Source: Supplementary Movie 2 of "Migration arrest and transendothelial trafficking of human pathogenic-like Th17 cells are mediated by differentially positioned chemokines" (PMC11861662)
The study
The authors sort CD4+ T cells from the blood of healthy donors into naïve cells and four memory subgroups by surface levels of the chemokine receptors CCR6 and CCR2, perfuse them over cultured human endothelial cells in flow chambers, and compare how each subgroup behaves.

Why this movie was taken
It is the representative recording for one memory subgroup, CCR6-negative CCR2-negative cells, with no inhibitor or blocking antibody. The chamber floor carries a layer of human umbilical vein endothelial cells (HUVECs) on fibronectin, pre-treated with TNF-α for 18–20 h. T cells are perfused at 37 °C at a shear stress of 0.75 dyne/cm² for 4 min, then 3 dyne/cm² for 16 min. Single panel, greyscale DIC (20× objective), no fluorescent marker. Acquired at four frames per second; this file has 100 frames, on average about 12 s apart, with the printed clock running from about 13 s to 20 min. Scale bar 100 µm.

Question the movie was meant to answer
How do T cells of this subgroup interact, if at all, with the endothelial layer under flow?

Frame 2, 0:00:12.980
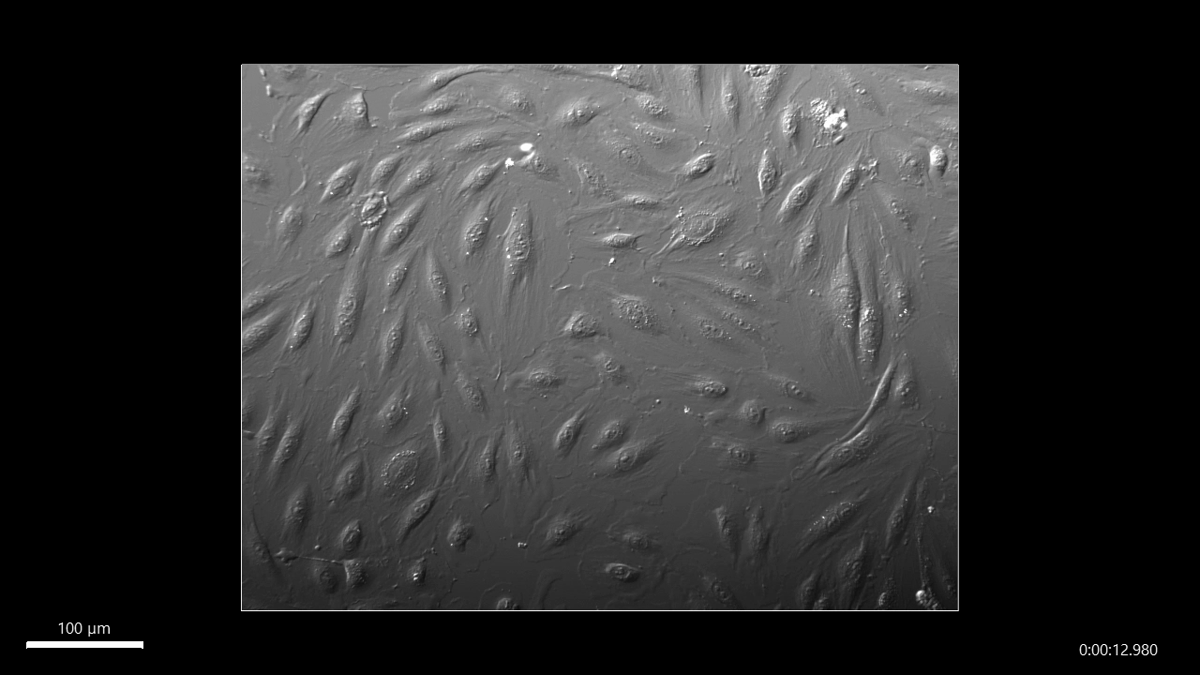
The floor of this chamber is a model of an inflamed venule wall, a sheet of HUVECs exposed to TNF-α overnight, and it is about to meet flowing CCR6-negative CCR2-negative memory CD4+ T cells. In other work, TNF-α makes endothelium display E-selectin, VCAM-1 and ICAM-1 and present chemokines. Selectins and VCAM-1 slow passing T cells into tethering and rolling. Chemokine signals then activate the integrins LFA-1 and VLA-4, so the cells arrest, crawl and may squeeze through the layer. None of these molecules is labelled here, so the T cells' behaviour has to stand in for them. The low opening shear gives cells time to attach, and the later fourfold rise tests whether those bonds hold. The question is how far this subgroup gets without CCR6 or CCR2.

At 13 s the endothelium is spread and essentially continuous, with thin cell borders and nuclei with clear nucleoli bulging above flat cytoplasm. Many cells are spindle-shaped and lie in local swirls, which probably reflects the cytokine treatment and crowding rather than seconds of flow. I see no clear population of attached T cells, which would be about 7–10 µm across. The few bright rounded bodies are probably dying endothelial cells or fragments, though a single early arrival cannot be excluded. This is effectively the baseline before recruitment.

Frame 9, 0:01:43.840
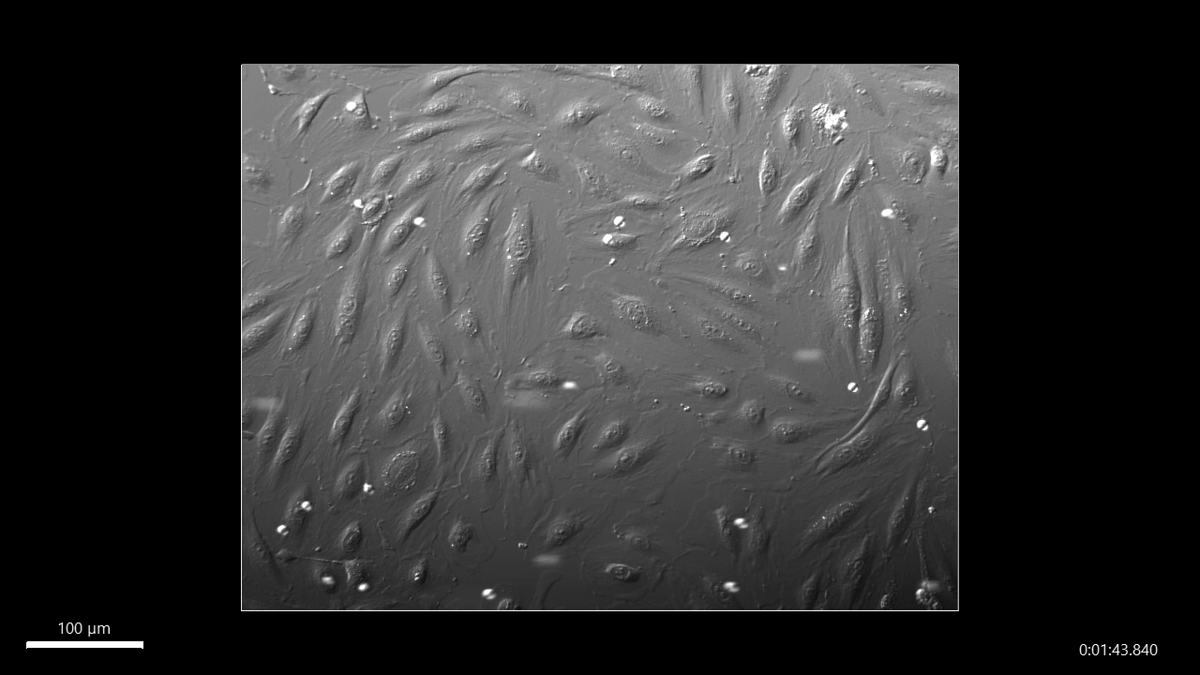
Memory T cells are now being captured from the flow, and a few have already gone from brief contact to stable arrest. About 18 bright, round cells of lymphocyte size sit on the endothelium, and faint horizontal smears are others passing above the layer, too fast or out of focus to resolve. One cell near the long curved endothelial cell has held its place since about 26 s, another at the lower left since about 39 s, and a third on a spindle-shaped HUVEC since about 78 s. Many others appear in one frame and are gone or elsewhere in the next, consistent with rolling or short tethers, though 13 s sampling cannot tell these apart.

Selectin and VCAM-1 bonds probably make the captures and activated integrins the arrests, so neither CCR6 nor CCR2 seems necessary for attachment at low shear. The arrested cells remain round, with no clear spreading or transmigration, and the endothelium is unchanged. The bright bodies that sat near the upper centre at 13 s have gone, so they were probably early T cells or loose debris, not fixed dying endothelium.

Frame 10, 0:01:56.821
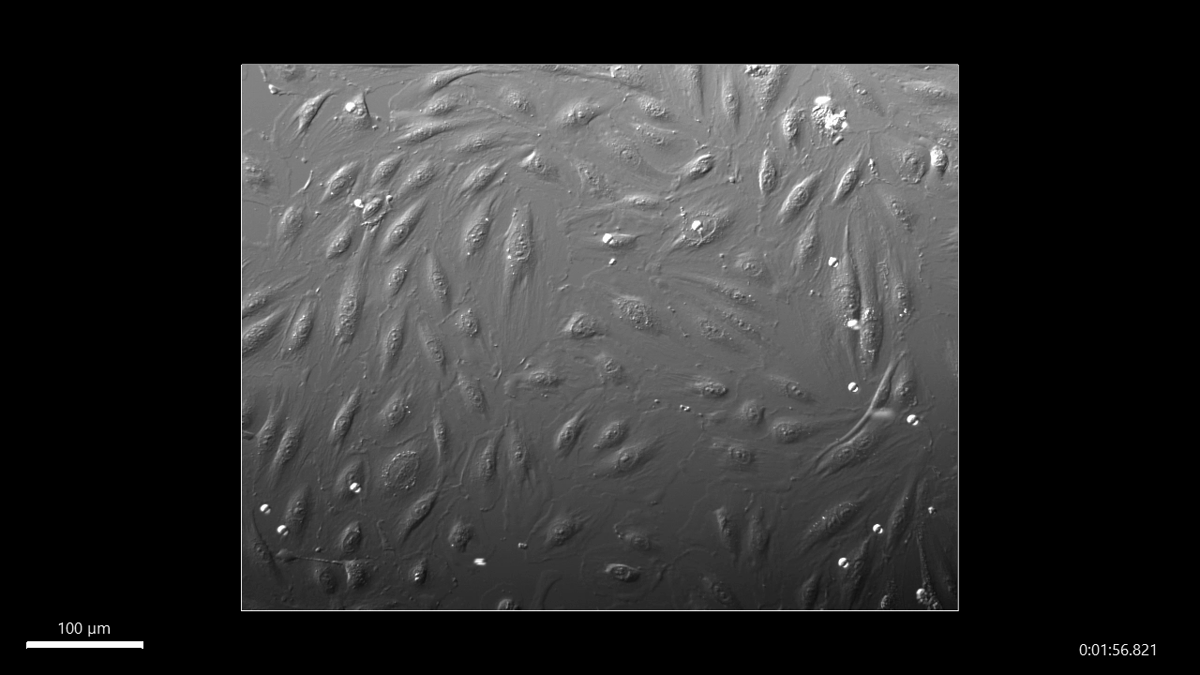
Most contacts are still brief or mobile at low shear. Only a minority have become firm, so the T cells on the layer turn over rather than simply pile up. The three arrested cells noted earlier have not moved, and two of them have now held for more than 75 s. Most other cells from 13 s ago have left their places. Several attached along the lower part of the endothelium are gone, new ones sit on the spindle-shaped HUVECs at the right, and the total is somewhat lower, about a dozen.

A few cells appear to have shifted roughly 10–35 µm, all toward the left. If these are the same cells, they moved at about 1–3 µm/s, as in slow rolling along the flow, although detachment and replacement could look alike. Probably selectin or VCAM-1 bonds form and break under drag, and only cells that receive enough integrin-activating signal stop. The holders remain round, without visible spreading or crossing, and the endothelium is unchanged.

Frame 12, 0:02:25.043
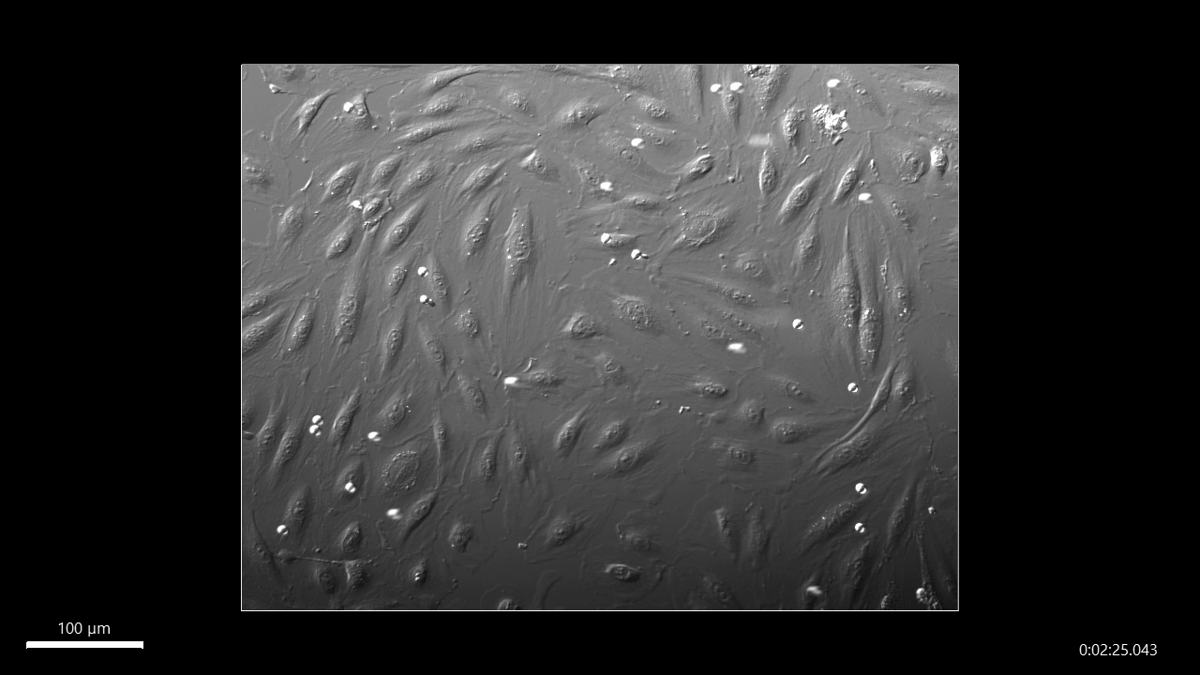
The memory T cells are still being recruited faster than they leave. About two dozen are now on or near the endothelium, up from roughly a dozen, though some are elongated blurs that may only be passing. Two round T cells have newly landed within about 25 µm of each other beside one HUVEC left of centre, where neither was present at 2:11; the lower one carries a small dark appendage.

One cell strengthens the case for slow rolling. Carrying a small trailing appendage on its upstream side, it moves from the large rounded HUVEC at upper centre about 23 µm, then about 34 µm, in successive 14 s steps, roughly 2 µm/s. The appendage may be a membrane tether, a uropod or adherent debris.

Another cell leaving the spindle-shaped HUVECs appears to slow from about 2.5 to below 1 µm/s, and one near the lower right creeps at about 0.5 µm/s. This range suggests that adhesion strengthens gradually, probably as chemokine-triggered integrins add to selectin or VCAM-1 bonds. The three firm holders stay put, the longest now for about two minutes. None has visibly spread or crossed, and the endothelium is unchanged.

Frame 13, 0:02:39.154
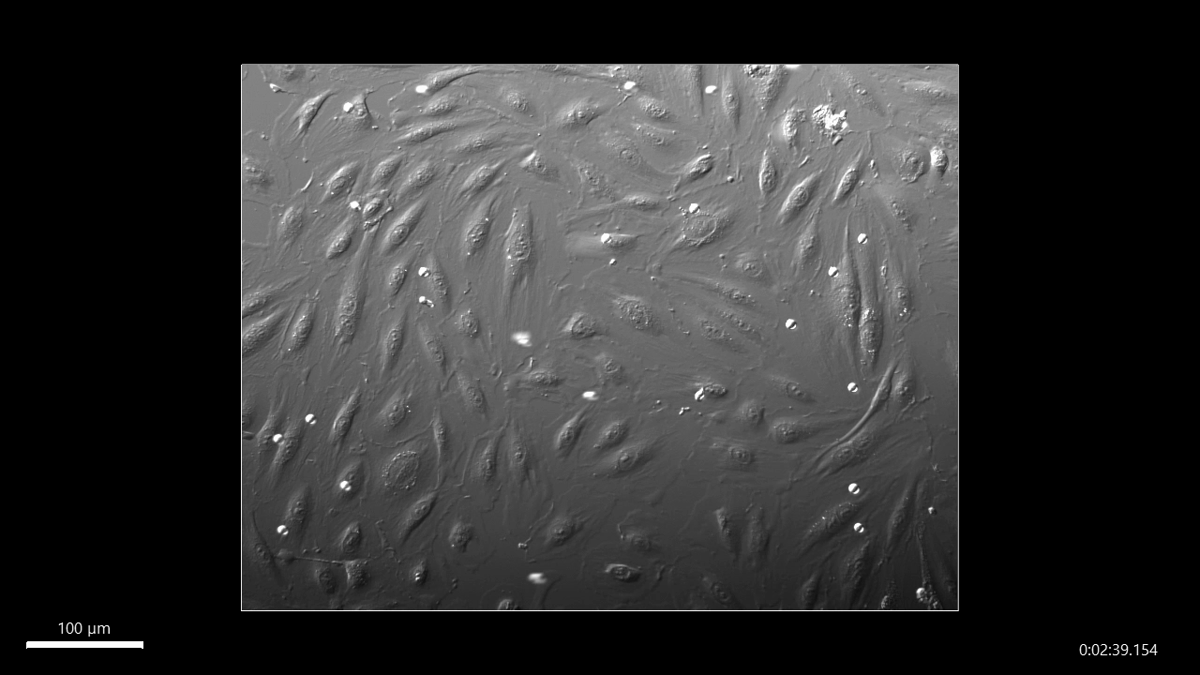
The attached T cells are sorting into strong and weak binders while recruitment and loss stay roughly balanced, with just over twenty bright cells present, several of them blurred and probably passing. The two T cells that landed beside the HUVEC left of centre have moved no more than about 1–2 µm, so they probably arrested almost at once. The cell that left the spindle-shaped HUVECs has moved only about 6 µm downstream, roughly 0.4 µm/s, so it is still decelerating. At the lower right the earlier creeper has nearly stopped, moving about 1 µm, while a newer neighbour creeps about 6 µm (0.4 µm/s).

Two touching cells at the lower left have separated. One appears to have moved about 34 µm, the other about 5 µm, although replacement is possible. Because they shared nearly the same endothelium and drag, their difference probably lies in how far each cell has activated its integrins.

The cell with the trailing appendage has left its last position, so its slow rolling did not lead to arrest there. New cells sit beside the large rounded HUVEC and on the right-hand spindle-shaped HUVECs. Two newcomers look irregular: one at mid-field is blurred and probably moving, while a sharper one beside a small spindle-shaped HUVEC below it is drop-shaped, possibly beginning to polarise, though one frame cannot show that. The long-term holders remain fixed and mostly round, with no visible crossing.

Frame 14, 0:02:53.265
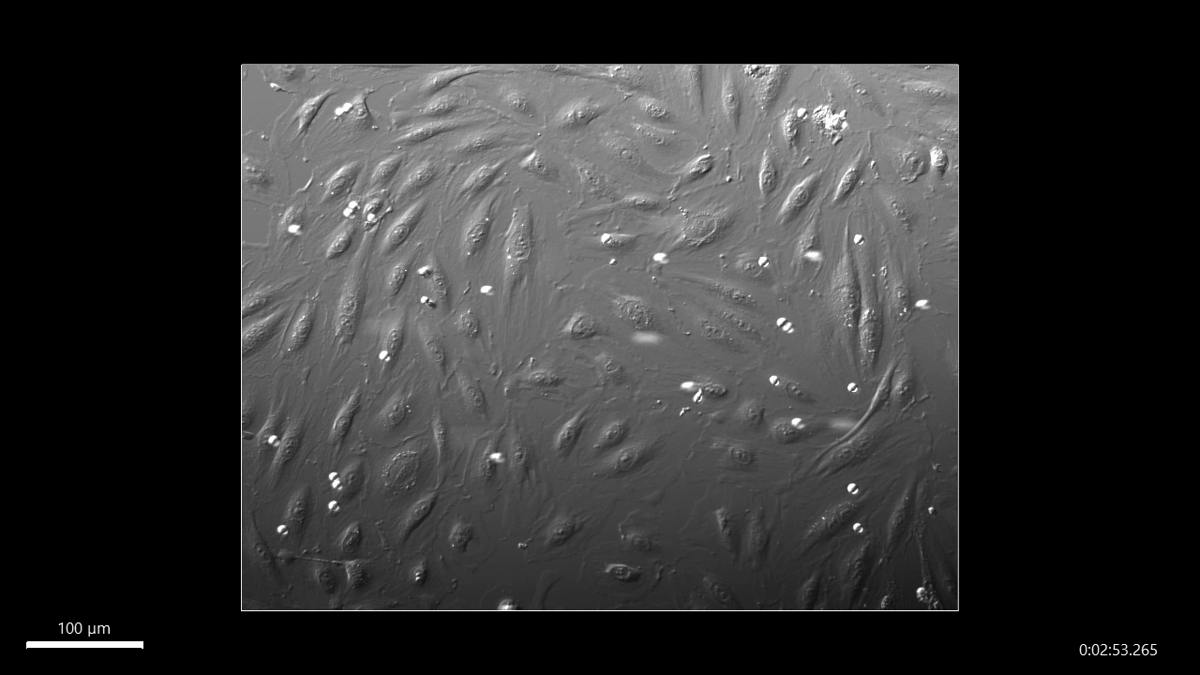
Capture is outpacing loss again, with about thirty bright T cells now on or near the endothelium, including several blurred ones that are probably still moving, and the first arrested cells are leaving the round state. Of the two that landed beside the HUVEC left of centre, the upper has drawn out to nearly three times as long as wide within about half a minute of arrest. The drop-shaped newcomer beside the small spindle-shaped HUVEC also stays in place and elongated. This probably means that chemokine signals have triggered actin-driven spreading on engaged integrins. The blurred mid-field newcomer has gone, so it was probably a cell in motion.

Other arrest is still round. The three long-term holders have not moved, and both cells at the lower right shifted by no more than about 1 µm. The cell that left the spindle-shaped HUVECs now touches a second T cell. Whichever member it is, it moved only about 2–8 µm.

Similar pairs appear at the upper and lower left. Flowing leukocytes can tether to adherent ones through L-selectin and PSGL-1, so such secondary capture is possible, but chance landing or a rolling cell catching up would look the same. The newcomer by the large rounded HUVEC has left. No crossing is visible.

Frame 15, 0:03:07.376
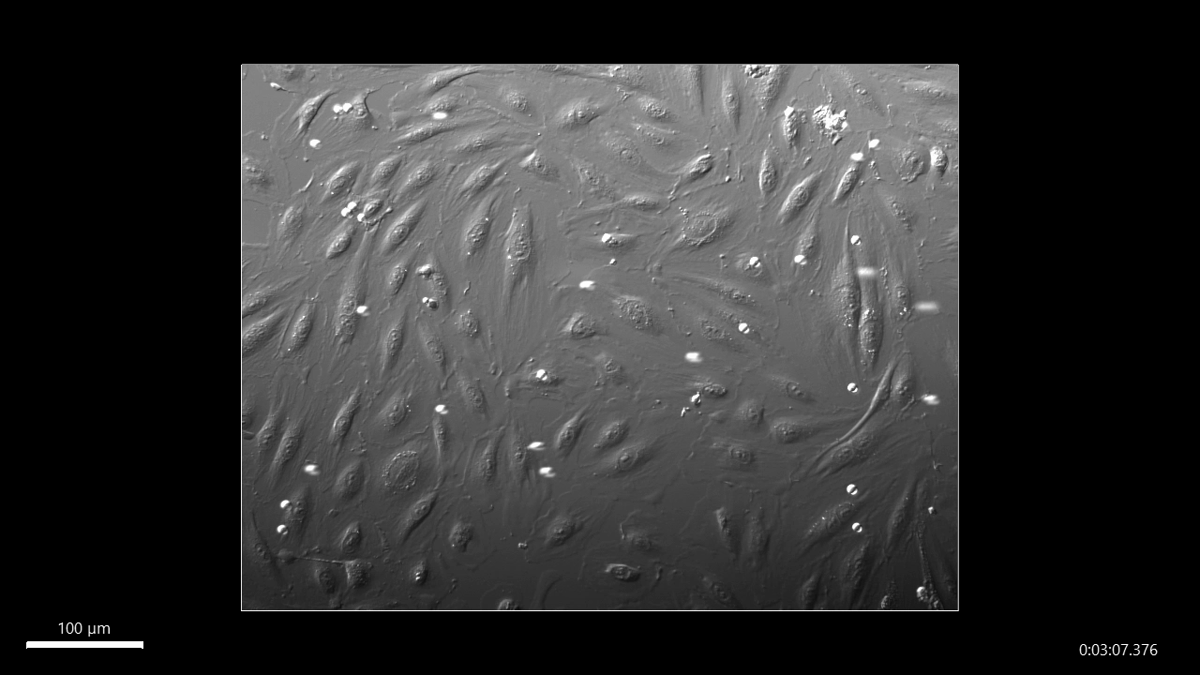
Capture and loss are now close to balanced. About 30 T cells remain on or near the endothelium, but many have left their earlier places and others have taken new ones. The strong binders persist: the three long-term holders are fixed, and both lower-right cells again shifted by no more than about 1 µm, so both now look arrested.

Weaker adhesion is still reversible. Neither member of the pair downstream of the spindle-shaped HUVECs remains in place. One may have rolled about 35 µm, or both may have detached, so the earlier deceleration did not reliably lead to arrest. The lower-left cluster has also dispersed. Two cells further upstream may have moved only 8–10 µm, about 0.6–0.7 µm/s, probably slow rolling if they are the same cells.

The two T cells left of centre are flattening. The upper has lost its round outline and lies as a broad irregular body against the HUVEC. In the lower, the bright ball shrinks as a darker body beside it grows, and the whole moved about 3–4 µm upstream. The drop-shaped cell near mid-field remains irregular. Such spreading would enlarge the adhesive contact and lower the cell's profile in the flow, and in other work it precedes crawling and transmigration. It is not itself evidence of crossing.

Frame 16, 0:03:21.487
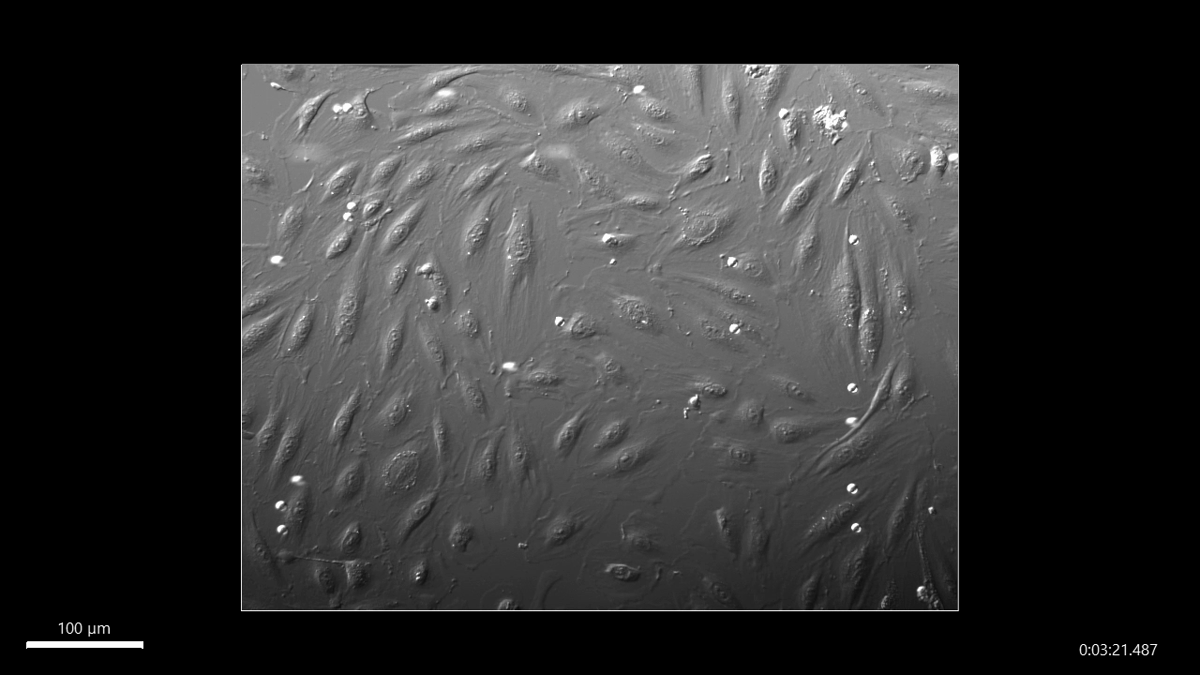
Loss now outpaces capture among the round cells: a little over twenty bright round T cells remain on or near the endothelium, down from about 30, while a few firmly bound cells go on to spread. The nominal shear step is not due until 4 min, so the loss probably reflects short bond lifetimes or fewer arriving cells rather than higher drag.

Two of the long-term holders are fixed and round, and the lower-right pair moved about 1 µm or less. Most loosely held cells in the lower centre have gone. Between these extremes, two cells right of centre probably rolled slowly downstream, about 8 and 19 µm (0.6 and 1.3 µm/s), and one beside the lower-left holder shifted about 4 µm. New cells sit on the long curved HUVEC and beside a mid-field HUVEC.

The third long-term holder, on the mid-field spindle-shaped HUVEC since about 78 s, now shows an irregular dark side, so it is probably starting to flatten there. In the lower cell left of centre the bright ball has been replaced by a broader dark body, as when a round cell spreads out, and the upper stays flattened. The drop-shaped mid-field cell has moved about 7 µm since 2:39, the first hint of crawling. None has clearly crossed.

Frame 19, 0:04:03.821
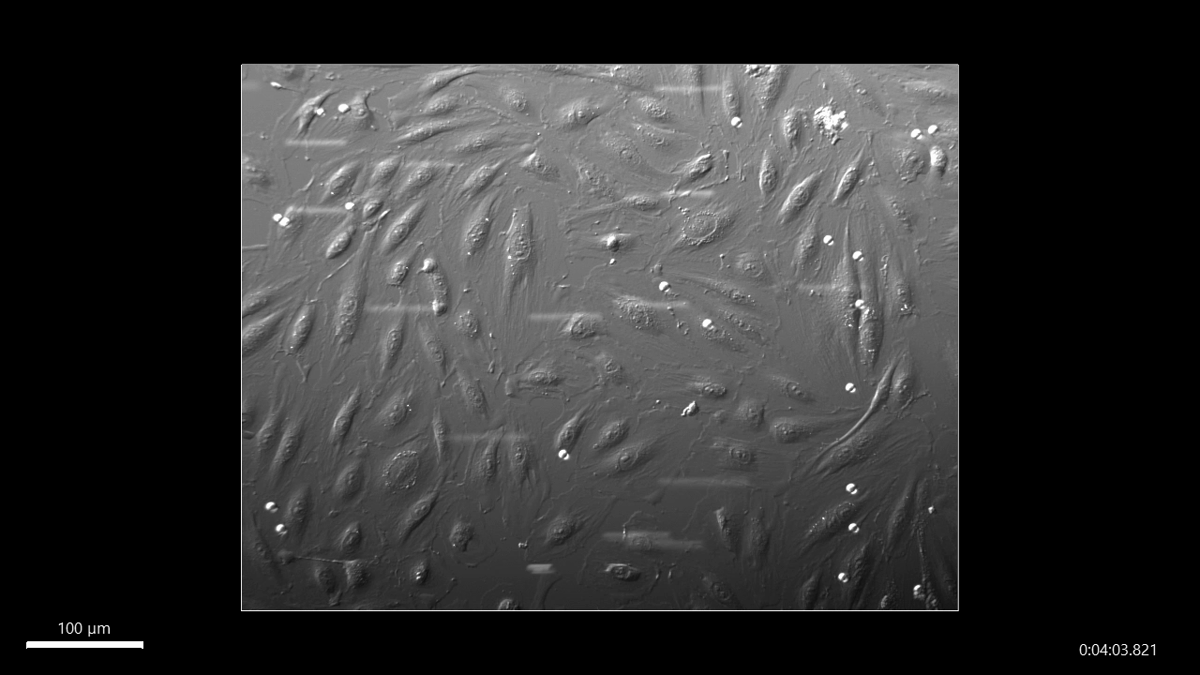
The fourfold shear rise has probably just arrived, and the strongest bonds withstand the first seconds of it. Passing T cells now leave streaks about 50–80 µm long, against roughly 35 µm or less before, so near-wall flow is faster. Yet about twenty round bright cells and four spread ones remain attached, with no mass detachment.

The holders beside the long curved HUVEC and at the lower left, plus the lower-right pair, shifted at most 1–2 µm. A newcomer that settled below that pair by 3:35 has also held.

Less secure cells appear to yield by moving rather than letting go. A round cell on the right-hand spindle-shaped HUVECs and another right of centre barely moved until 3:50, then apparently slid about 20 µm downstream. Drag probably broke some bonds while new ones formed, although replacement is possible.

Four T cells that arrested at low shear have now spread: the third long-term holder, which has lost its round outline on the mid-field spindle-shaped HUVEC, the pair now capping the two ends of one HUVEC left of centre, and the drop-shaped mid-field cell, which has crawled a further 9 µm. Spreading probably adds integrin bonds and lowers drag. None has clearly crossed, and a few seconds is too short to judge lasting shear resistance.

